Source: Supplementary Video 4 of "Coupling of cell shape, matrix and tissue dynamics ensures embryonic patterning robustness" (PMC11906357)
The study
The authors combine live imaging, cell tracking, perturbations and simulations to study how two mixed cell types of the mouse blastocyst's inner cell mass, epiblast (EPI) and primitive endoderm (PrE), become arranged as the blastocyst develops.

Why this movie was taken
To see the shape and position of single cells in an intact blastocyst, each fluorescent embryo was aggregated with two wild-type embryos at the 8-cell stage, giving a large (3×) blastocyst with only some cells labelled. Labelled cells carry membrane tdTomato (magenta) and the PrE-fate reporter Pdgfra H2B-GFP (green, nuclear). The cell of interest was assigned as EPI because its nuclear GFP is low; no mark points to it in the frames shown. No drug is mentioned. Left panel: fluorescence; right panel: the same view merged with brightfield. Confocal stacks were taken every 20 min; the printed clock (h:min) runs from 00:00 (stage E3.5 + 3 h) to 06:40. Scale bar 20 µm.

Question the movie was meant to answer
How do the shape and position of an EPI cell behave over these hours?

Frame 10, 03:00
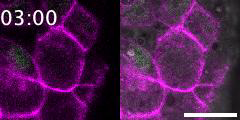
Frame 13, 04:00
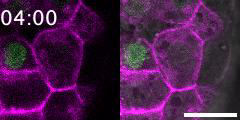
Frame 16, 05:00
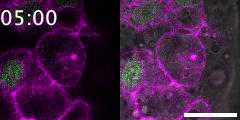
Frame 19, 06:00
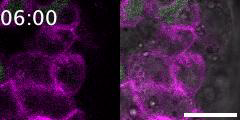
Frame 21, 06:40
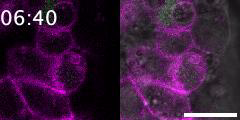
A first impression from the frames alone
A large membrane-bound compartment appears and collapses in the EPI cell just before it rounds for division. Seen: a diffuse tdTomato patch at 04:20, a sharp eccentric ring about 9 µm across at 04:40 with a dark interior, a bright spot about 2 µm wide at 05:00, and dim patches in the sphere at 05:20. The ring is brighter than most of the cell's own outline, which suggests densely packed or doubled plasma membrane. Inference: it could be a large vacuole or macropinosome, an inpocketed microlumen, or a neighbour or cell fragment taken up and then broken down. The outer labelled profiles, similar in size, left this plane about an hour earlier, so uptake of one is possible but unproven. From other work, fluid-filled microlumens and uptake of dying cells both occur in early mammalian embryos. Collapse right before rounding would be a way to return membrane or fluid before mitosis. The neighbouring plane shows a smaller ring in the same cell, which favours a rounded body over a flat artefact.

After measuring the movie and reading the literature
Large rings inside inner cells before division
A round membrane-lined body about 8 µm wide is seen inside one early mouse embryo cell about 40 minutes before it appears to divide, but similar bodies were seen in three other cells of the same embryo and one was still present during division, so a collapse before division is not shown.

The test that would decide this, following the ring through the z-stack, cannot be run on these files. What follows rests on one plane per 20 minutes, plus a second plane from Video 3.

The ring is real. At 04:40 the probable EPI cell contains a closed, eccentric tdTomato ring, 7.9 µm by fit and about 2.7 times brighter than its flanks. Video 3, the same embryo in another plane, has a smaller ring at the same place and time, so it is a rounded body. Against the first reading, the inside is as bright as or brighter than nearby cytoplasm over most of its area, so fluid is not shown. Ring brightness lies between the free outline and a labelled-labelled contact, which leaves single and double membrane open.

Division soon after is likely. At 05:20 the faint H2B-GFP forms a 10.6 x 4.1 µm bar in a round cell and two profiles follow, so the ring is about 40 minutes before a metaphase-like figure.

'Appears and collapses' is not shown. The view changes between frames, the later spot has about 30% of the ring's excess signal, and Video 3's plane shows no clear spot at 05:00.

Three dividing cells could be compared in this embryo. In this one the ring left the plane before the metaphase-like stage. In a second, a compartment about 9-10 µm wide was still beside condensed chromatin at 00:40-01:00. In a third, no ring was seen in the plane, yet a bright patch lay by the chromatin. So 1 of 3 fits the proposed order, and the spot may be ordinary mitotic membrane clustering (inference).

Similar bodies occur apart from division: an 8.3 µm tailed ring at 03:00 in Video 5, out of the plane by 03:40, and a long-lived vacuole in a reporter-positive cell. That makes 4 cells in one embryo. Video 2, the only independent specimen, has lasting rings.

The passages searched do not describe these bodies. Fig. 3b stops this cell at 04:00; its lower row at 03:00 shows the other ring unmarked. The nearest paper opened reports large vesicles and microlumina at E3.0; engulfed dying cells and endothelial inverse blebs are relatives.

Best guess: a vacuole or inpocketing, its timing before division perhaps chance (about 50%); next, a neighbour's bleb (about 30%). Cause and contents are untested.

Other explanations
(a) Bleb or protrusion of a labelled or unlabelled neighbour indenting the cell: about 30%. For: ring lies close to the outer edge; brightness between single outline and double contact; tail on the Video 5 ring; bleb-like shapes in Video 2. Against: ring closed in both available planes, no neck seen. Needs the z-stack.
(b) Engulfed cell fragment or apoptotic body: about 12%. For: engulfment of dying cells in mouse blastocysts is documented (PMC8085119). Against: no GFP-bright condensed chromatin inside, no obvious refractile content (weak, since WT debris would carry no GFP). No frame shows uptake of the outer neighbour.
(c) Closed vacuole that collapses before rounding, giving the spot: about 7%. For: order patch, ring, spot, round cell, in 1 cell. Against: compartment persists with condensed chromatin in another cell; bright patches beside chromatin occur in a dividing cell with no ring in the displayed plane (Video 3, 05:40-06:00) and again at 06:20 here.
(d) Optical or compression artefact: about 1%, contradicted by the second plane.

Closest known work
Nearest opened: PMC6912163 (passages read): large cortical actin-coated vesicles and microlumina in E3.0 mouse embryos, secreted into intercellular space. Same: large compartments in early mouse embryos, membrane marker. Differs: outer cells at lumen onset, earlier stage. Left as new: the size, stage (E3.5-E4) and position inside ICM cells, one near a division; descriptive only.
PMC8085119 (passages read): more than 20% of apoptotic cells in mouse blastocysts engulfed, in ICM and TE. Same: large membrane-lined bodies in ICM cells are possible. Differs: contents are dying cells.
PMC9944300 (passages read): giant vacuoles as inverse blebs in endothelium, lasting 10-50 min. Same: shape and lifetime class. Differs: cell type and pressure setting.
PMC8896887 (abstract opening only, not opened): surface fluctuations in EPI/PrE sorting; not shown to involve internal rings.
No paper on pre-mitotic vacuole collapse in EPI cells was found; the search covers titles and abstracts of open papers only.

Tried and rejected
Signal in ring against spot as a test of collapse: spot about 30% of ring section, inconclusive in one plane. Interior intensity: went against 'dark interior'. Brightfield content: no clear refractile body, but the merged panel's green channel also shows the ring, so weak. Ring fit: worked for Video 4 frame 15 and Video 5 frame 10; plausible in Video 3 frames 2-3; failed in Video 3 frames 1 and 4. Uptake of the outer neighbour: no frame shows it. Flat artefact: rejected by the second plane. Pre-mitotic collapse as a rule: 1 of 3 dividing cells at most.

